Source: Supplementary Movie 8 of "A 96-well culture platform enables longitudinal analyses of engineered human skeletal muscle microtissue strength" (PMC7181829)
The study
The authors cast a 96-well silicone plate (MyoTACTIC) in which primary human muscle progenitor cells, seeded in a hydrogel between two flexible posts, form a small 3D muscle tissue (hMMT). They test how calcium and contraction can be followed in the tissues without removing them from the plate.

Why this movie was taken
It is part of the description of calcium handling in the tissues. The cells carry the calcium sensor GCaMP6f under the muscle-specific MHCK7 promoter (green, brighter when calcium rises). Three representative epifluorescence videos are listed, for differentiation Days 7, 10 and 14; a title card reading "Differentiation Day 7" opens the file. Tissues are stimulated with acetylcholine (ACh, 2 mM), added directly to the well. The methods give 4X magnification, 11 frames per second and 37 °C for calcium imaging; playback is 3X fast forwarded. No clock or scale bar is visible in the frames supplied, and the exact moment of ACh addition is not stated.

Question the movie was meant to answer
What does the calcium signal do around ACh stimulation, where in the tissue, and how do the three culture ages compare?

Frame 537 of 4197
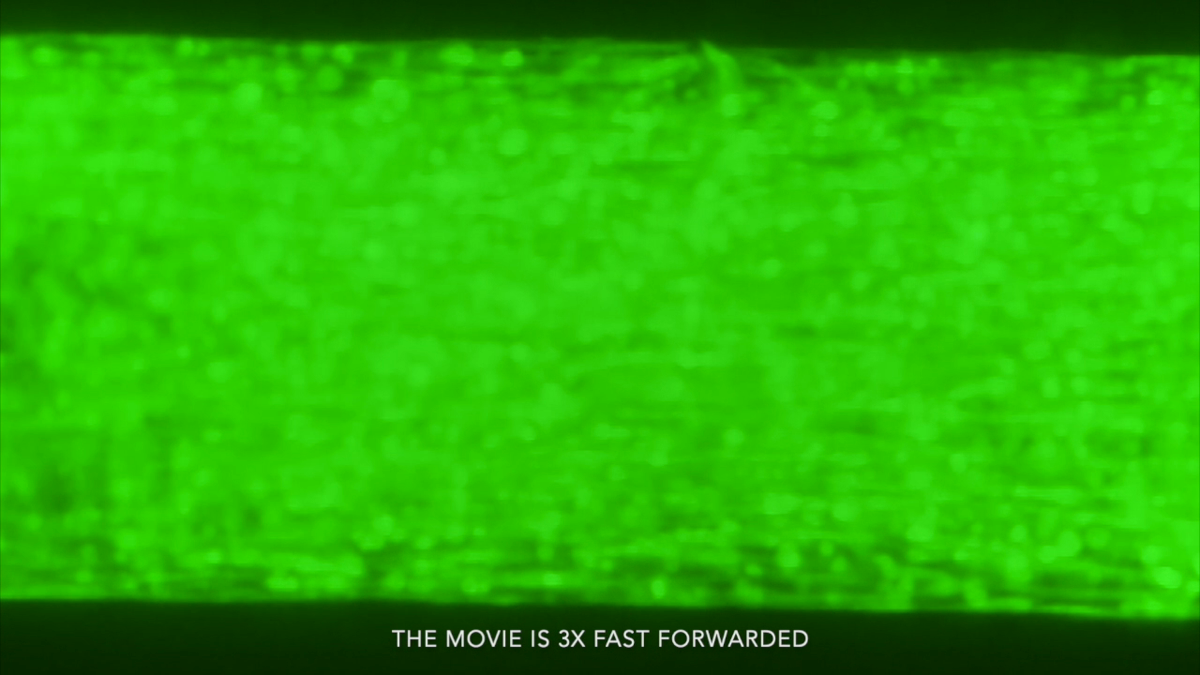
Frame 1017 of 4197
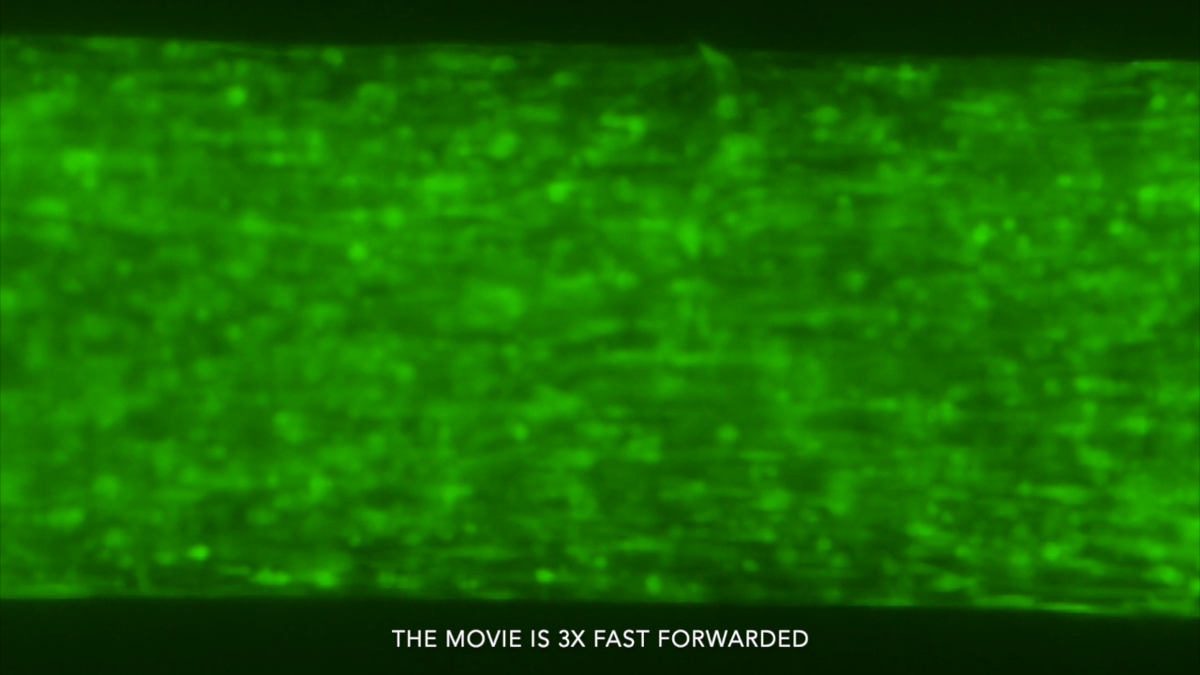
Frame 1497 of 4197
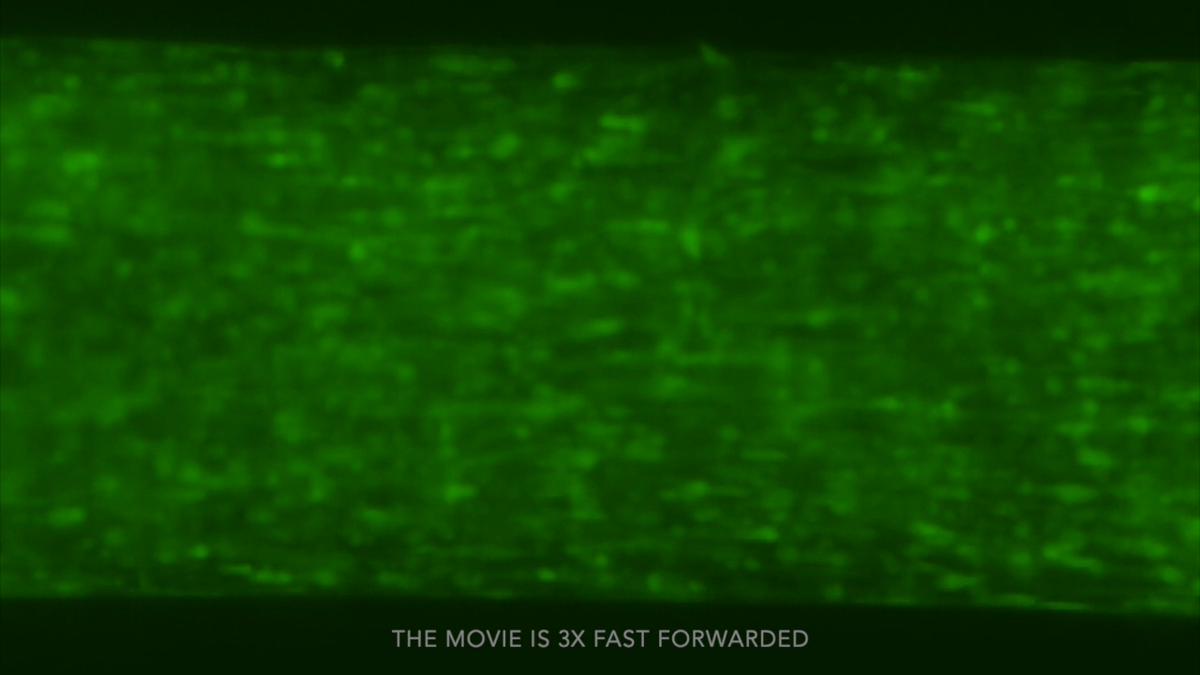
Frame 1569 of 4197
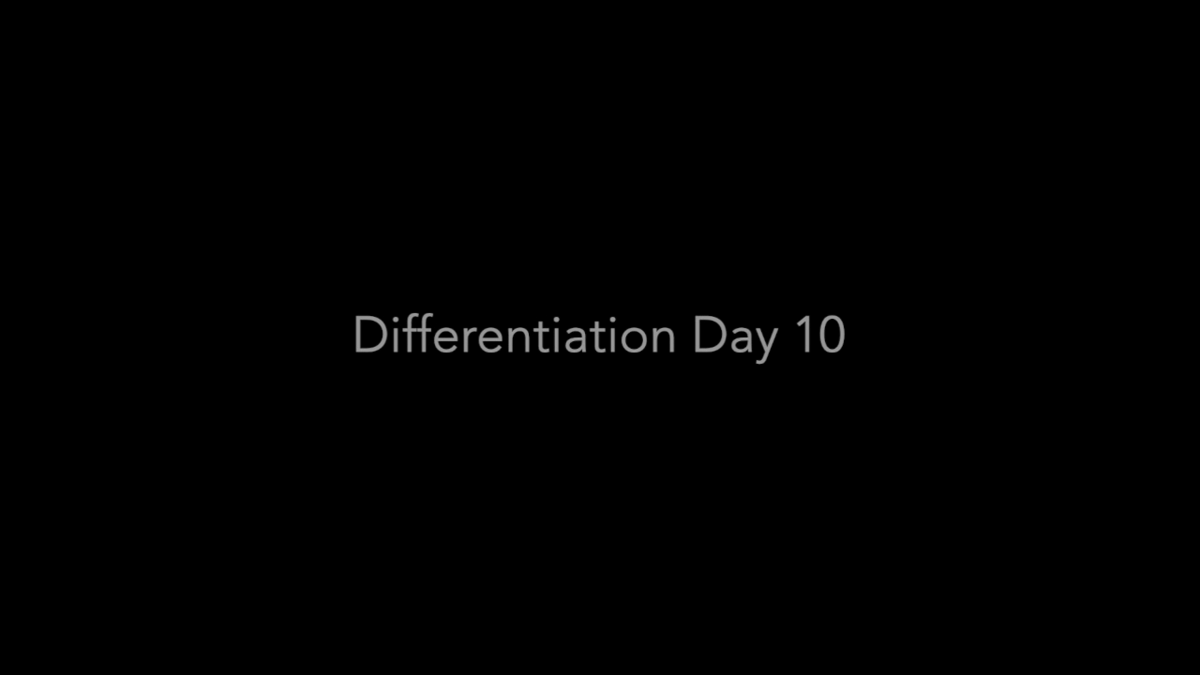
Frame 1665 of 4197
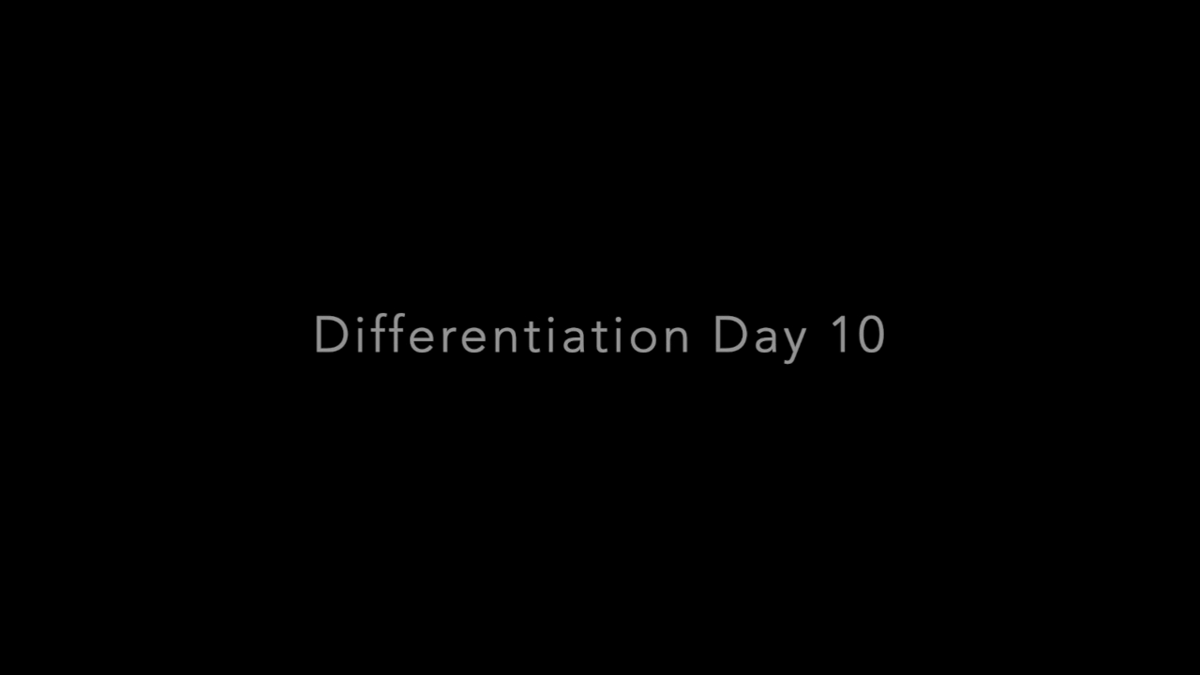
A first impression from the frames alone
Shortening relaxes hundreds of frames before the displayed calcium falls. The notes measure peak shortening near 560, 1950 and 3150-3165, then relaxation while most of the displayed GCaMP6f rise remains. Three tissues repeat it. Sensor or camera saturation is the simplest cause, but loss of force at high calcium (metabolite build-up, reduced myofilament sensitivity, slipping attachments) would look the same and would matter for a strength assay.

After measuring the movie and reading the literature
Muscle tissues relax while calcium sensor stays bright
In all three lab-grown human muscle tissues filmed after acetylcholine, the visible middle had lost half its shortening while the calcium sensor still displayed about nine tenths of its rise; a sensor that stays bright at calcium too low to hold force is the likely but untested reason.

The key tests cannot be run on this film: the posts are out of view, so force is unseen, and there is no low-affinity calcium indicator or re-stimulation. What can be measured is the length of the visible middle of each tissue and its displayed brightness.

On that basis the first reader is right about timing in 3 of 3 tissues. After acetylcholine the field shortens 2.2-2.6% (peaks at frames 547, 1933, 3165) and is half relaxed at 673, 2073 and 3221, with 92, 93 and 99% of the displayed rise remaining. End-to-end displacement agrees. Correcting for tracking drift of 0.3-0.9% strain moves these to 89, 92 and 99%. With tubocurarine, the one tissue tested shows no contraction to ACh.

Several measurements narrow the claim. Width recovers later, leaving only 75% of the displayed rise at Day 7. The Day 10 left third is half relaxed only at 56%, and the Day 14 tissue contracts very unevenly. At Days 7 and 10 brightness is already falling as the tissue relaxes. So relaxation runs ahead of the calcium display; it does not always precede it.

The best explanation, untested, is that sensor and muscle read different parts of the calcium range. GCaMP6f is half-bright at 88-220 nM; force needs more calcium and falls steeply (established knowledge). The display is also compressed near its top, without hard clipping. A milder version of the same order occurs in 15 of 15 electrical tetani, half relaxed at 61-76% of the rise. My conversion to calcium depends on an assumed affinity and is a plausibility check only.

One result speaks against a purely optical account. In the Day 14 field mean, contraction at equal brightness is much smaller on the fall than on the rise, and this survives drift and blue-channel checks. It is 1 of 3 tissues: Day 10 shows the opposite at high brightness and Day 7 is mixed. The left third of the Day 14 tissue also reverses in length. Uneven contraction is adequate to explain it, so true force loss is possible but not claimed.

The paper plots ACh calcium (Fig. 4d) but post movement only for tetani (Fig. 3d; Supplementary Fig. 7). The nearest paper, Madden 2015, describes separate ACh calcium and force traces; I could not view those figures. What remains new is the same-film timing in these three tissues. The practical lesson: a late ACh fluorescence tail should not be read as continuing contraction.

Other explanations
1. Uneven contraction and length passed between regions (about 55% as a contributor, mainly Day 14). For: thirds differ several-fold in size and timing; Day 14 left third loops opposite to the field mean in length. Against: end-to-end length and width give the same order in 3 of 3 tissues, though width at Day 7 lags much less.
2. Signal from non-contracting cells, rounded cells or nuclei clearing slowly (about 30% contributor). For: late frames show bright round spots rather than streaks. Not quantified.
3. True force loss at high calcium: metabolite build-up or reduced myofilament sensitivity (about 15% as a material contributor). For: Day 14 field loop (1 of 3 tissues). Against: Day 10 loops the other way at high brightness, Day 7 mixed; tetanic contraction is held, but only for about 2 s, so that is a weak test.
4. Hard clipping as the sole cause (about 5%). Against: no pixels above 250 and a rounded top; the Day 14 field loop persists in blue. Soft compression does contribute.
5. Slipping attachments (about 5%). The posts are unseen; direct registration leaves about 0.4-0.5% shortening at the end, not lengthening, but this does not exclude slip outside the view.
6. GCaMP off-kinetics (under 5%). Against: half-decay of tens of ms at 37 °C (22-fold above 3 ms); Movie 7 brightness falls within seconds.

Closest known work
Nearest: PMC4337710 (Madden 2015; text opened; its figures could not be viewed). Same: engineered human muscle, MHCK7-GCaMP6, ACh bolus, an ACh calcium trace (Fig. 3E) and an ACh force trace (Fig. 3 supplement 3B), tubocurarine block. Differs: traces are listed in separate panels and the passages read compare amplitudes, not timing; the unseen figures may already contain the mismatch.
PMC5138832 (opened): GCaMP6f affinity and kinetics; no muscle.
PMC5030304 (opened): discusses fluo-3 decaying more slowly than the thin-filament change in a fibre twitch; same kind of mismatch, other dye and time scale.
PMC6516829 (opened by keyword): human 3D muscle with calcium imaging; nothing on this in the passages returned.
PMC4545874 (abstract only): calcium handling differs in human fibres and myotubes.
LEFT AS NEW: only the same-film timing of shortening and GCaMP6f under sustained ACh in these 3 tissues.

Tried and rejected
Rejected: hard clipping as sole cause; tracking drift as sole cause; ACh-addition artefact (tubocurarine control); a general force-loss loop (Day 14 only, 1 of 3). Corrected from my first report: tetanic half-relaxation is at 61-76% of the rise, not 72-80%; the Day 14 loop is not shared by its left third; Day 10 is not a single curve in blue (fall above rise), and at green 180-200 its chained length is lower on the fall. A check gave no output and was replaced by a check. Not measured: twitch strain, tubocurarine tetanus, fibre-only brightness.

